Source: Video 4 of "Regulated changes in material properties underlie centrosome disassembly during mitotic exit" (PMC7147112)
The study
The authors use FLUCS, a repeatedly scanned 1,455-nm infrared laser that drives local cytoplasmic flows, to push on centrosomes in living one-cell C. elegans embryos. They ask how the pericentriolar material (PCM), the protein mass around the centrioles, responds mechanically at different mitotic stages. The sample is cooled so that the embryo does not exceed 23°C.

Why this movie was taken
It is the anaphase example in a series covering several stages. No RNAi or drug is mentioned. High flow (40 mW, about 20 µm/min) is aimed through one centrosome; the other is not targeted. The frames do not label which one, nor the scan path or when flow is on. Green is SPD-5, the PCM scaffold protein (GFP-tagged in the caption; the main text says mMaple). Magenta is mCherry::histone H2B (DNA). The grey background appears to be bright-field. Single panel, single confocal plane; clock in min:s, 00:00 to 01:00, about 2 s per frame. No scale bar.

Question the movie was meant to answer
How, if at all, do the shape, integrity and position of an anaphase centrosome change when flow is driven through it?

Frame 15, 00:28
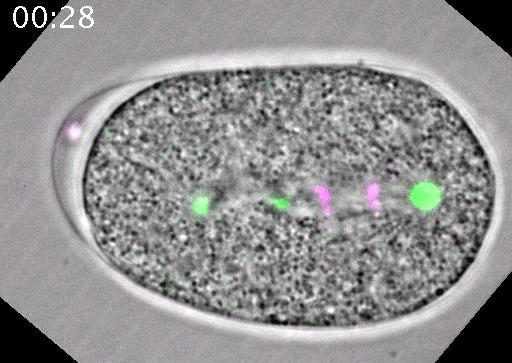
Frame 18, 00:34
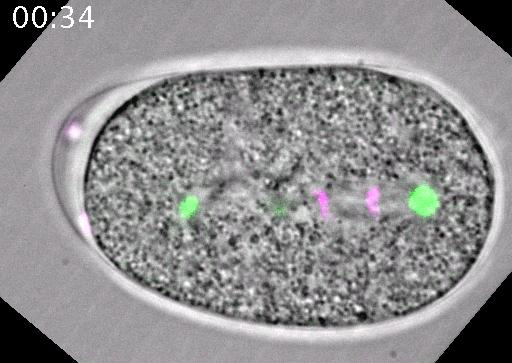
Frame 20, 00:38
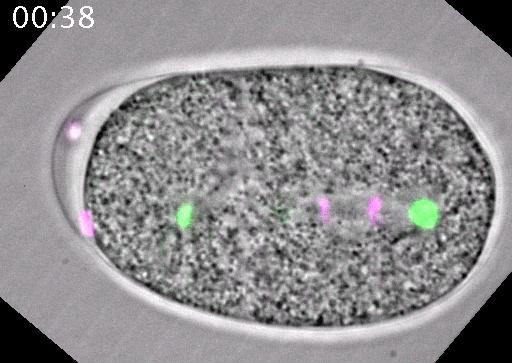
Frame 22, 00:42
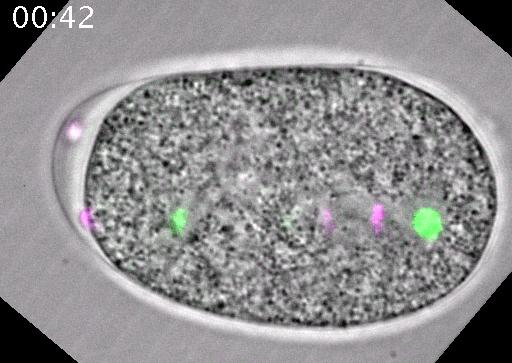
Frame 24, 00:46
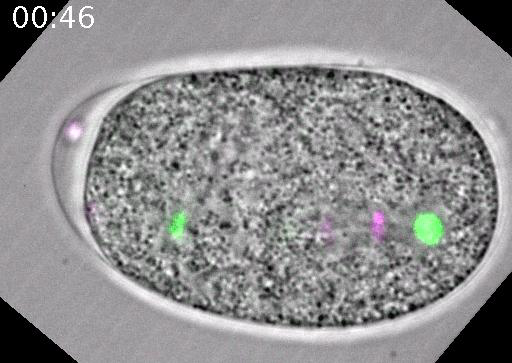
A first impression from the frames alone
The zygote may be rotating inside its eggshell, which would explain the 'focal shift' in my notes. Seen: a second H2B-positive polar body on the anterior cell surface appears from about 00:28-00:30, is brightest near 00:38-00:42 and is almost gone by 00:46-00:48, while shifting along the anterior cortex. The polar body beneath the eggshell keeps nearly the same place and brightness. Plain stage or focus drift should usually alter both, though a body deep in focus could hide a small drift. Established: C. elegans zygotes show a chiral, actomyosin-dependent rotation about the long axis inside the eggshell around anaphase of the first division. Inference: the cell surface, and perhaps its contents, are turning through the focal plane. That would revise my reading of the anterior plate and inner remnant fading as simple defocus, and means fragment trajectories may be two-dimensional projections of a rolling cell. Whether imposed flow or pole fracture changes this rotation is unknown.

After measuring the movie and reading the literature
A dividing egg cell's surface rolls inside its shell
In one dividing worm embryo, the cell surface and probably its outer contents appear to roll about the long axis for about 16 seconds inside a motionless eggshell, carrying a polar body through the imaging plane; such rolling is already known, and whether the laser-driven flow affected it was not tested.

This is one event in one embryo. A direct test of rolling needs a second focal plane, and a test of cause needs matched embryos without flow; neither exists here.

A polar body is a natural landmark on the zygote's surface. One lies outside the cell under the eggshell and keeps its place and brightness. A second, on the anterior cell surface, is absent at first, enters the plane by about 00:28, peaks at 40 s and is nearly gone by 48 s, while its centre moves along the cortex from y=222 to about 195 px. The anterior and lower eggshell move less than 0.4 px. The observation is confirmed, and drift or refocusing explains it poorly.

If the cell rolls, granules far from the axis should leave the focal plane fastest. From 32 to 48 s frame-to-frame granule correlation falls to 0.49-0.58 at the edges and 0.61-0.66 near the axis, from about 0.8; unrelated frames give 0.41-0.45. Longer lags in quieter periods show no comparable edge loss. In four other movies the edge-selective dip is absent, but none covers mid-anaphase.

Some measurements go against a rigid roll. The centre loses correlation too, and the profile is almost flat within 50 px of the axis, with extra loss only beyond about 70 px. A free circle fit puts the axis away from the midline and doubles the rate to 11 deg/s, against about 5 deg/s with the axis fixed. Granules inside the anterior cap do not visibly move with the polar body, although matching there is poor. I therefore claim rolling of the surface and outer cytoplasm (about 75%); whether the core turns is open.

The first reader's further idea, that rolling explains the fading of the anterior plate and inner remnant, is not supported: the posterior plate, posterior centrosome and outer fragment stay visible in the supplied frames.

The source paper's searched text does not mention rotation. Its Fig 1F shows this embryo, with the polar body in one panel and flow-off between about 40 and 50 s of movie time. The granule loss ends in that interval, but started about 22 s after flow onset.

Rotation of the zygote before first cytokinesis is reported (PMC7394549), and compression is reported to induce rotational flow (PMC6803361); embryos here were mounted with 15-um beads. The phenomenon is thus known. Only a flow effect could be new, and it is untested.

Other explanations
1. Surface or cortex-plus-periphery rotation over a core that stays put (a narrower form of the claim): about 30%, included in the 75%. For: extra loss only beyond about 70 px, flat profile within 50 px, posterior spindle stays in plane. Against: none decisive; the centre loses correlation as well.
2. FLUCS-driven three-dimensional circulation of cytoplasm plus a separately moving polar body: about 10%. For: centre loss as well as edge loss; authors note flow can move centrosomes out of focus. Against: flow is visible from about 8-10 s but loss starts at 32 s; V6 under high flow lost more at the centre than the edge (0.72-0.79 against 0.81-0.86), the opposite pattern, though it ends at early anaphase.
3. Polar body alone slides on a local patch: about 8%. For: only one surface landmark; granules just inside the anterior cap show no steady upward motion, though matching is poor. Against: simultaneous granule loss in anterior, middle and posterior thirds (thirds pooled all rows, so edge selectivity was not tested third by third).
4. Stage or focus drift: about 4%. For: single plane; other movies have focus or stage steps. Against: shell and outer polar body unchanged; steps elsewhere lower edge and centre alike.
5. Skipped frames: under 3%. The clock is regular and lag profiles lack the edge loss.

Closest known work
PMC7394549 (passages opened), nearest: a whole-cell rotation before P0 cytokinesis, and P0 net-rotating flows that 'resemble whole embryo rotations (Schonegg et al., 2014)'. Same: zygote, first division, rolling in the shell. Differs: no imposed flow; cortex imaged directly.
PMC6803361 (passages opened): zygote rotational flow induced by compression between plates; cites reports that spindle and nuclei rotate. Differs: myosin cortex, no FLUCS.
PMC11194556 (passages opened): whole-embryo rotation at the AB division; embryos essentially free to rotate in the shell. Differs: two-cell stage.
PMC4269833 (listed, not opened): chiral counter-rotating flow in the zygote.
Schonegg et al. 2014, the primary report, was not found in PMC and is known here only through citing papers. Left as new: only a possible effect of imposed flow, untested.

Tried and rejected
Drift or refocusing (fixed shell and outer polar body). Skipped frames (lag profiles). In-plane shear (high correlation with larger motion after 48 s). Carriage of the polar body by neighbouring cytoplasm (no steady upward motion inside the cap, poor matching). Roll as cause of the anterior plate fading (not supported). Handedness (not readable). Rotation rate (4.5-5.4 deg/s with fixed axis, 11 deg/s with free axis, a check: not robust). Rigid roll as the whole explanation of granule loss (centre also loses correlation). Bright-field contrast was not uniform either: mid-radius contrast fell from about 22 to 19 by frame 23 while the edge stayed near 22, unexplained. The weak return of the polar-body signal at 54-56 s is also unexplained.

